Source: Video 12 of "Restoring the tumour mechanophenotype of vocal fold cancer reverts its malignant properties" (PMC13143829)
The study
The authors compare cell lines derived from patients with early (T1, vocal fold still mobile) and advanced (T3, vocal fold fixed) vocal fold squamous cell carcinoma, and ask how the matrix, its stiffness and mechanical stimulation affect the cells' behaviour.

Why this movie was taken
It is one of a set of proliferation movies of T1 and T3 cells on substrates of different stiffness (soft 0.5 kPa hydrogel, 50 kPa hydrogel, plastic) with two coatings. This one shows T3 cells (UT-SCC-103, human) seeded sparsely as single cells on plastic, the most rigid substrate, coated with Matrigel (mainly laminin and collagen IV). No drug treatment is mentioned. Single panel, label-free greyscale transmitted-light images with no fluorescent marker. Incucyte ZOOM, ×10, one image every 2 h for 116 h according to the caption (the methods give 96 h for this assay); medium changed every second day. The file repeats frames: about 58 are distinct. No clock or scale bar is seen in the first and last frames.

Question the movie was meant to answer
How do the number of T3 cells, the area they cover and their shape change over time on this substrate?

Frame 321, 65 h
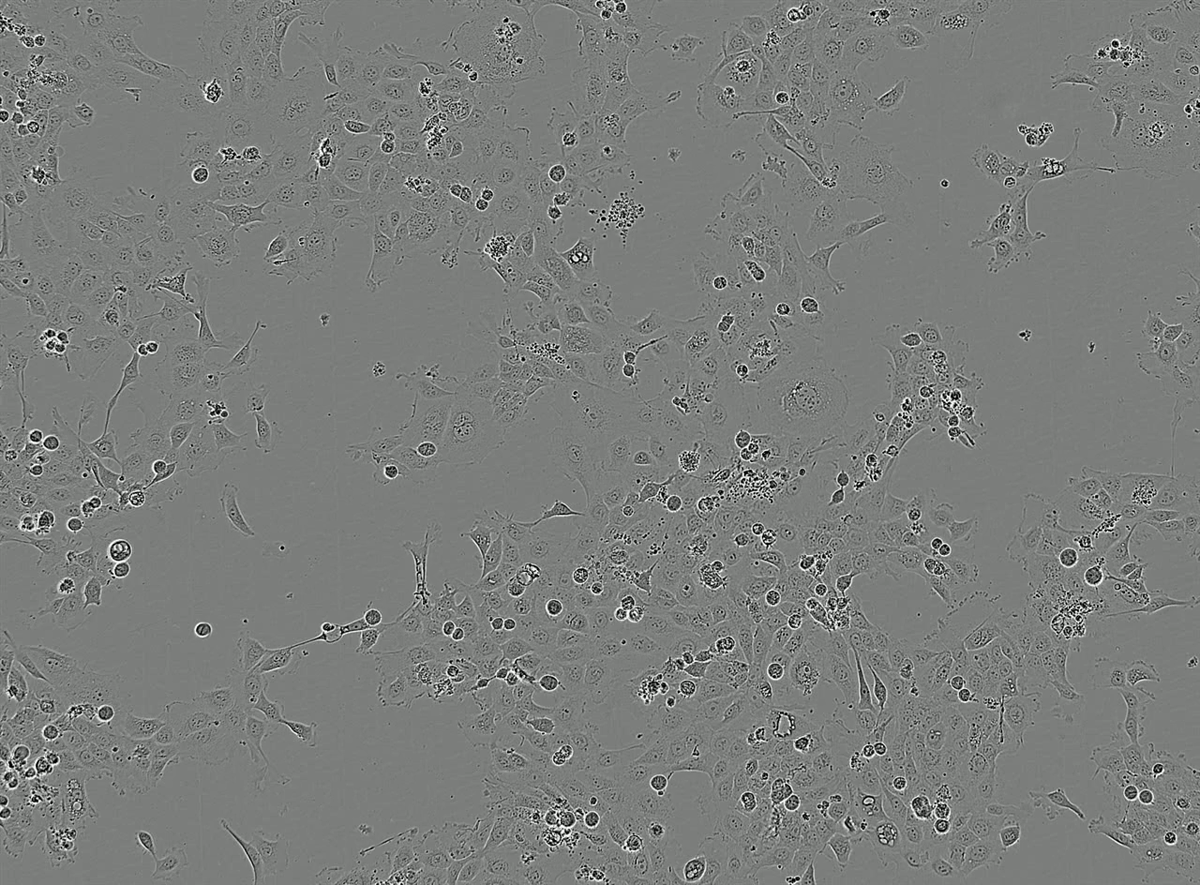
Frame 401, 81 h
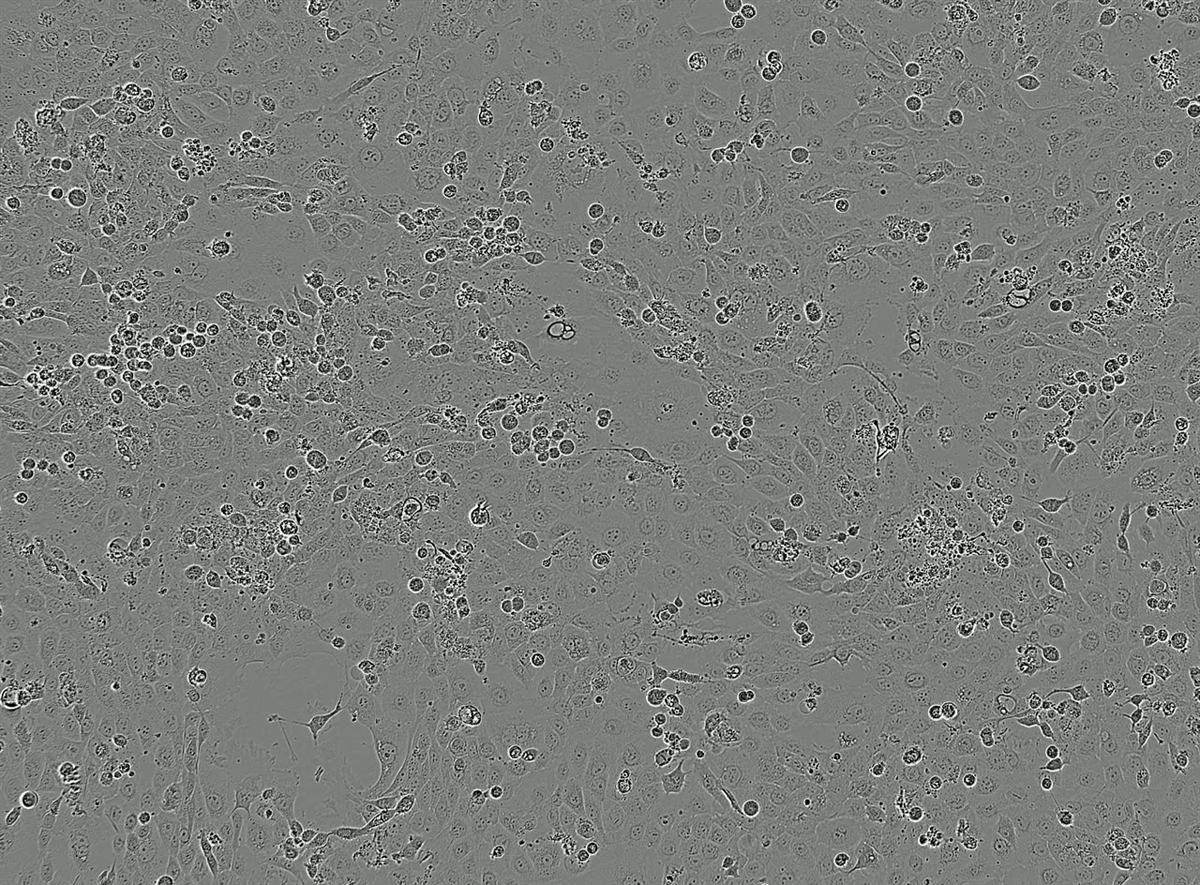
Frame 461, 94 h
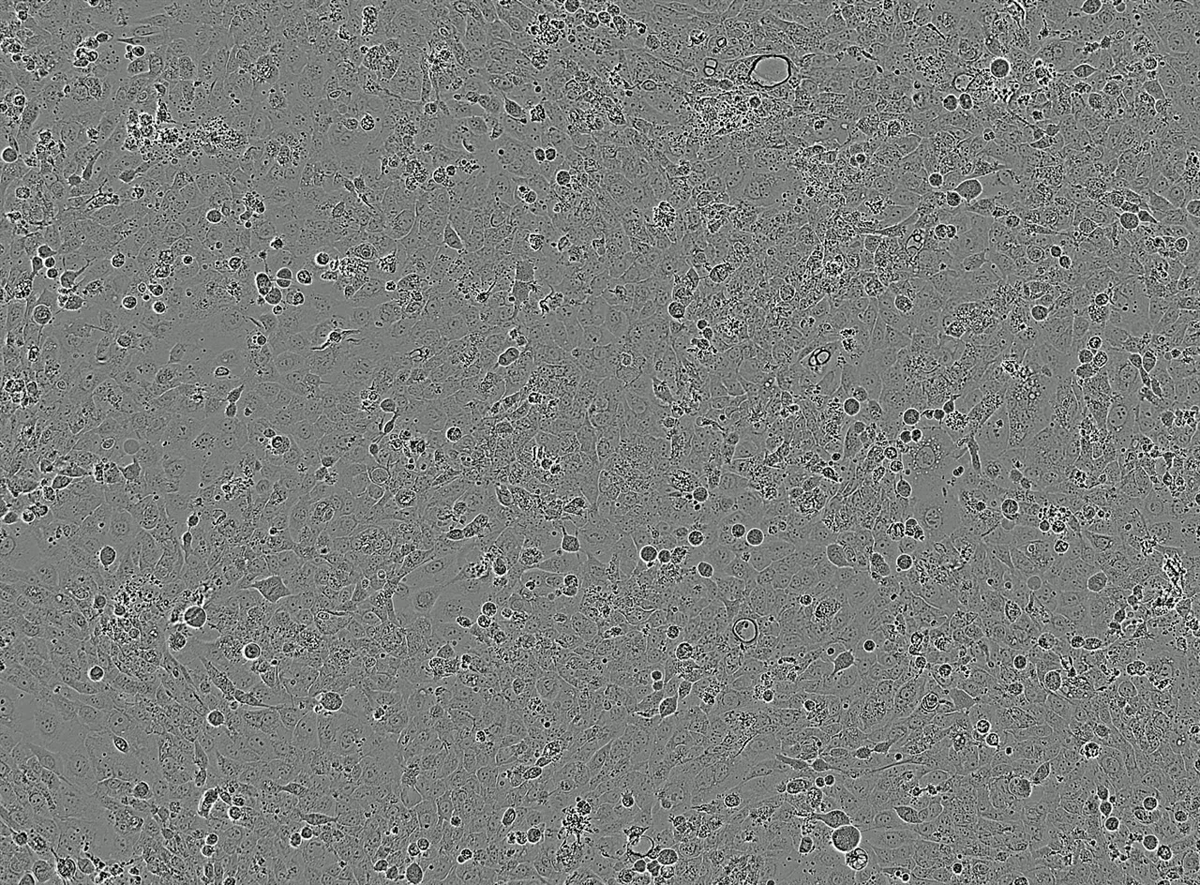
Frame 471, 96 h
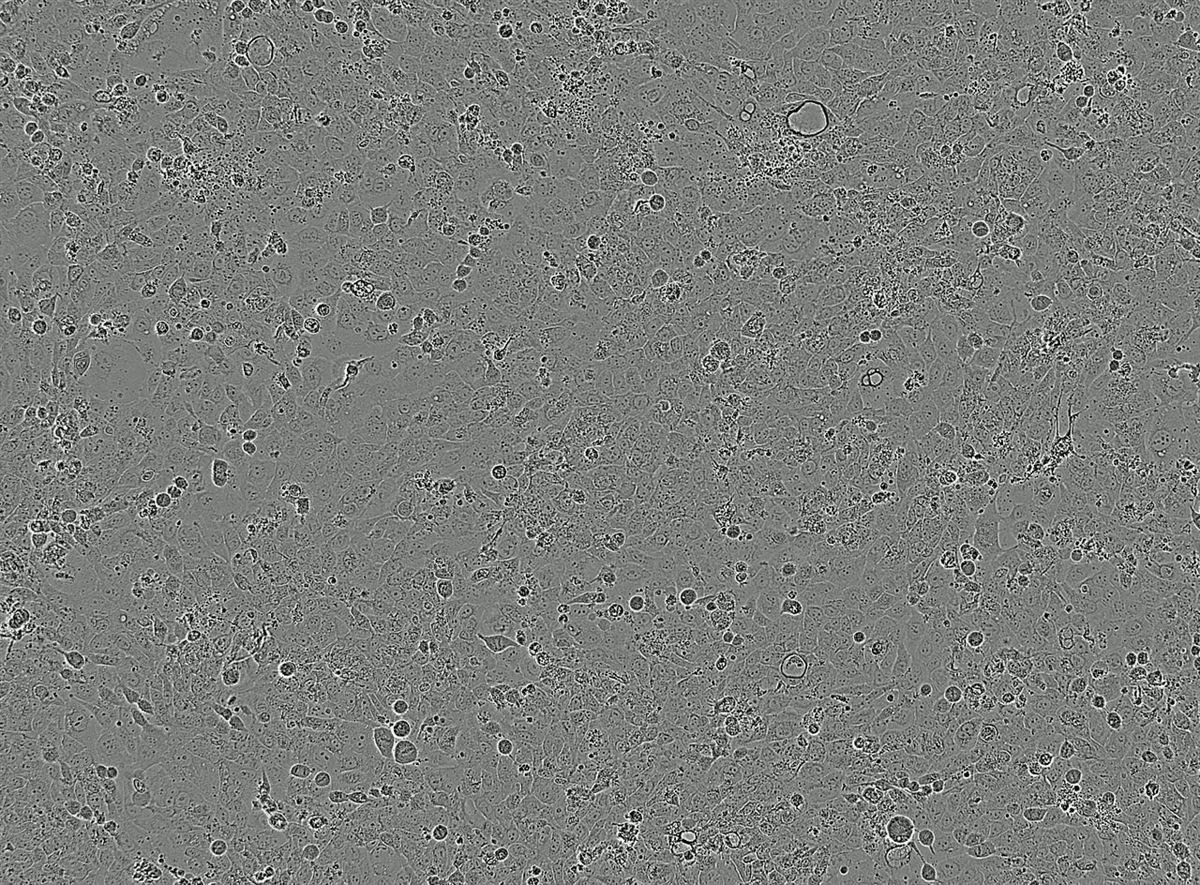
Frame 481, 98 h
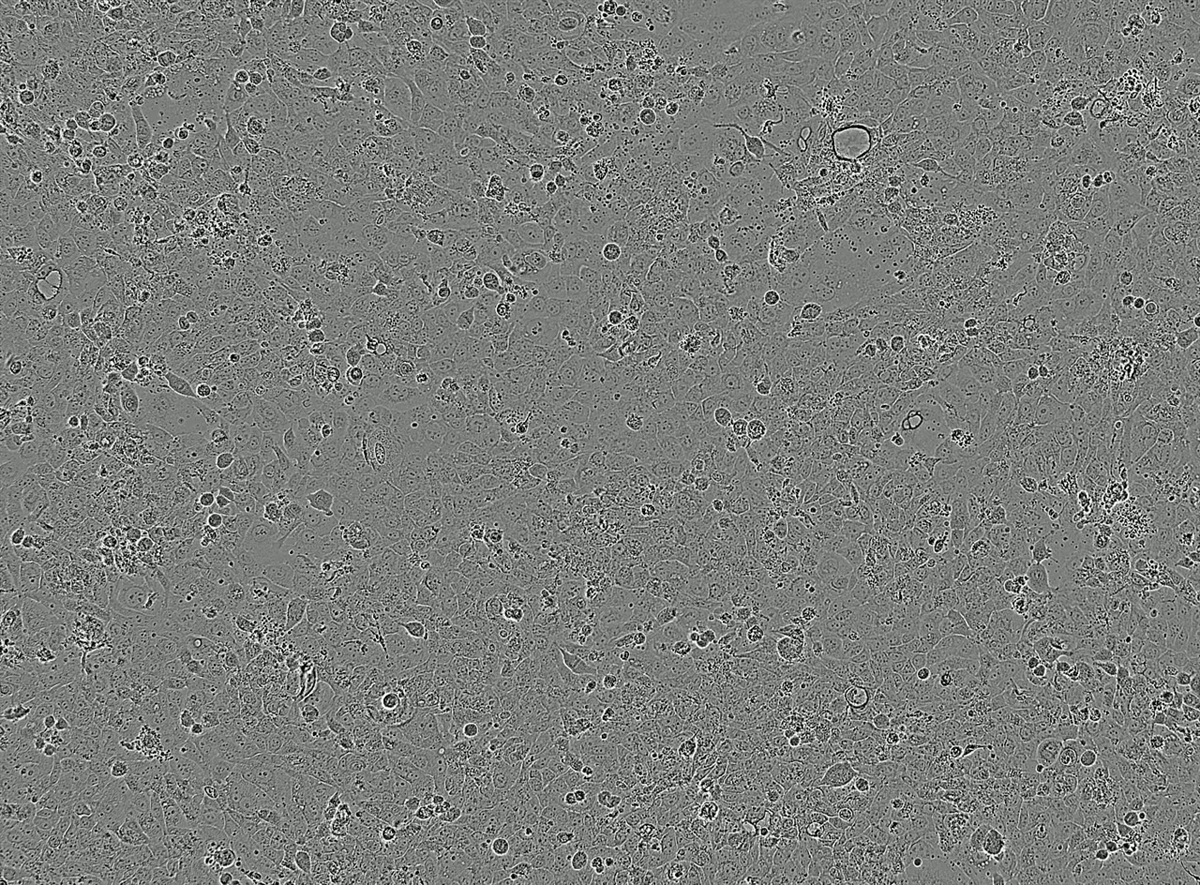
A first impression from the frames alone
Directed sheet flow seems to switch on abruptly after the fronts meet. Seen: before closure, margins move in several directions, including toward the left edge (the lower sheet's edge until about 76 h). From about 76 to 81 h, internal landmarks barely move sideways: the paired-ring structure and the lower-left opening keep nearly the same horizontal position. Between 81 and 86 h that opening moves about a tenth of the field width to the right (very roughly 35 µm/h), and the whole layer then keeps this direction to 116 h. Inference: contact may let many cells align polarity within a few hours (solid-to-flocking transition), or the sheet may come loose from the plate. Such a sharp, closure-linked onset is not explained by the background.

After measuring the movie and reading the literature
Cancer cell sheet starts flowing together after closing
In two of two wells where late-stage vocal fold cancer cells nearly filled the camera field, their unaligned movements became one shared flow of the layer at roughly 30-45 µm per hour as the last gaps closed, rightward in one well and downward in the other; what causes it was not tested.

Not testable here, so said first: whether closure causes the flow. That needs replicate wells closing at different times, neighbouring fields, and no medium change near closure. Only two T3 fields nearly closed among the movies opened; both show the change.

T3 vocal fold cancer cells on Matrigel-coated plastic spread for three days and fill the field. The first reader thought the layer then abruptly began to move as one. The rightward onset is real; 'abrupt' and 'from rest' are not.

Seen. While gaps remain, tracked patches move at 36-55 px per 2 h without common direction (order 0.18-0.34, many false matches). Free area falls from 21% at 72 h to 6% at 78 h and 2% at 84 h. At 72-78 h the field drifts down towards the gap; at 80-86 h it turns right. All three landmarks followed turn right, one of them only after 82 h. Few tiles pass the null until 92-96 h; from 100 h 12 of 12 do, with order 0.98 and about 62-68 px per 2 h, roughly 44-48 µm/h. It is a turn and a build-up over half a day.

The stage did not move sideways, and a mark on the plastic stays put as the opening passes.

On collagen-fibronectin plastic the same cells change later, by 92-98 h at 5-8% free area, and flow down. T1 fields did not close, so their lack of flow is no control for closure.

Against the closure reading: a common plate shift at 90-92 h, probably medium exchange, coincides with the second well's onset and precedes full order in the first. The late flow is curved and slightly expanding, as part of a well-scale swirl would be. In a preformed T3 monolayer order wanders between 0.13 and 0.78.

Inferred. Active alignment once free edges vanish fits best (about 0.6); a larger swirl or push is the main rival (about 0.25).

The source paper reports flocking of T3 monolayers, weaker than T1, and uses these movies for confluence only. A related paper reports sustained flocking of vocal fold cancer cells, and keratinocyte sheets flow after serum. What is left is a time course of emergence in two fields: a new case of a known kind.

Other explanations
1. Well-scale swirl, or push by growth outside the field: about 0.25 as main driver. FOR: in the closed main field 12 of 12 tiles give curl -24 to -38 and divergence +24 to +26 px/2h per 1000 px, i.e. streamlines curve over a few millimetres and the layer expands about 1% per hour. AGAINST: no slowing to 114 h. One 1.7 mm field cannot decide.
2. Medium change as trigger: about 0.1 as sole cause, possible contributor. FOR: EGF or serum triggers flocking in quiescent HaCaT (PMC12866692, PMC6131553); plate handling at about 90-92 h precedes full order in both wells. AGAINST: rightward flow at 80-86 h in the main movie comes first.
3. Sheet detaching and sliding: about 0.03. AGAINST: no tear or fold seen, flow steady for 18 h. Not tested directly.
4. Stage drift: excluded in x.
5. Earlier flow missed by velocimetry: about 0.02; the upper-right landmark shows no net rightward motion at 66-80 h, but many early matches are false.

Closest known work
Nearest: PMC13143829 (source, opened by passages and figures): the same T3 cells flock in preformed monolayers. PMC12866692 (opened by passages): vocal fold cancer cells show constitutive sustained flocking, connexin-dependent, enhanced by EGF; HaCaT and A431 flock after EGF. PMC6131553 (opened by passages): serum-restimulated quiescent HaCaT sheets flow over millimetres, mean up to 37 µm/h; persistence rises with density; unsynchronised confluent cells mostly moved without order. Left as new: only the time course of emergence from sparse T3 culture, near the last few per cent of free area, in 2 fields.
Seen as search openings only: PMC9371707, PMC7075903. Memory lead not found by search: density-driven ordering of keratocytes (Szabo 2006).

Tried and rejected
Small-window PIV lost late frames; a first full-resolution PIV gave no output; unnormalised cross-correlation gave spurious edge peaks, replaced by a high-passed, mirrored-null version. Stage drift rejected. Stage-corrected single pairs and flow gradients were added on review: they did not separate MOESM8's onset from plate handling, and the curl speaks for a larger swirl. I withdraw an earlier statement that cells exchange neighbours freely: late crops do not measure it. Searches for flow onset at gap closure found no direct match. Cannot be run here: replicate closing wells, neighbouring fields, medium-change controls.

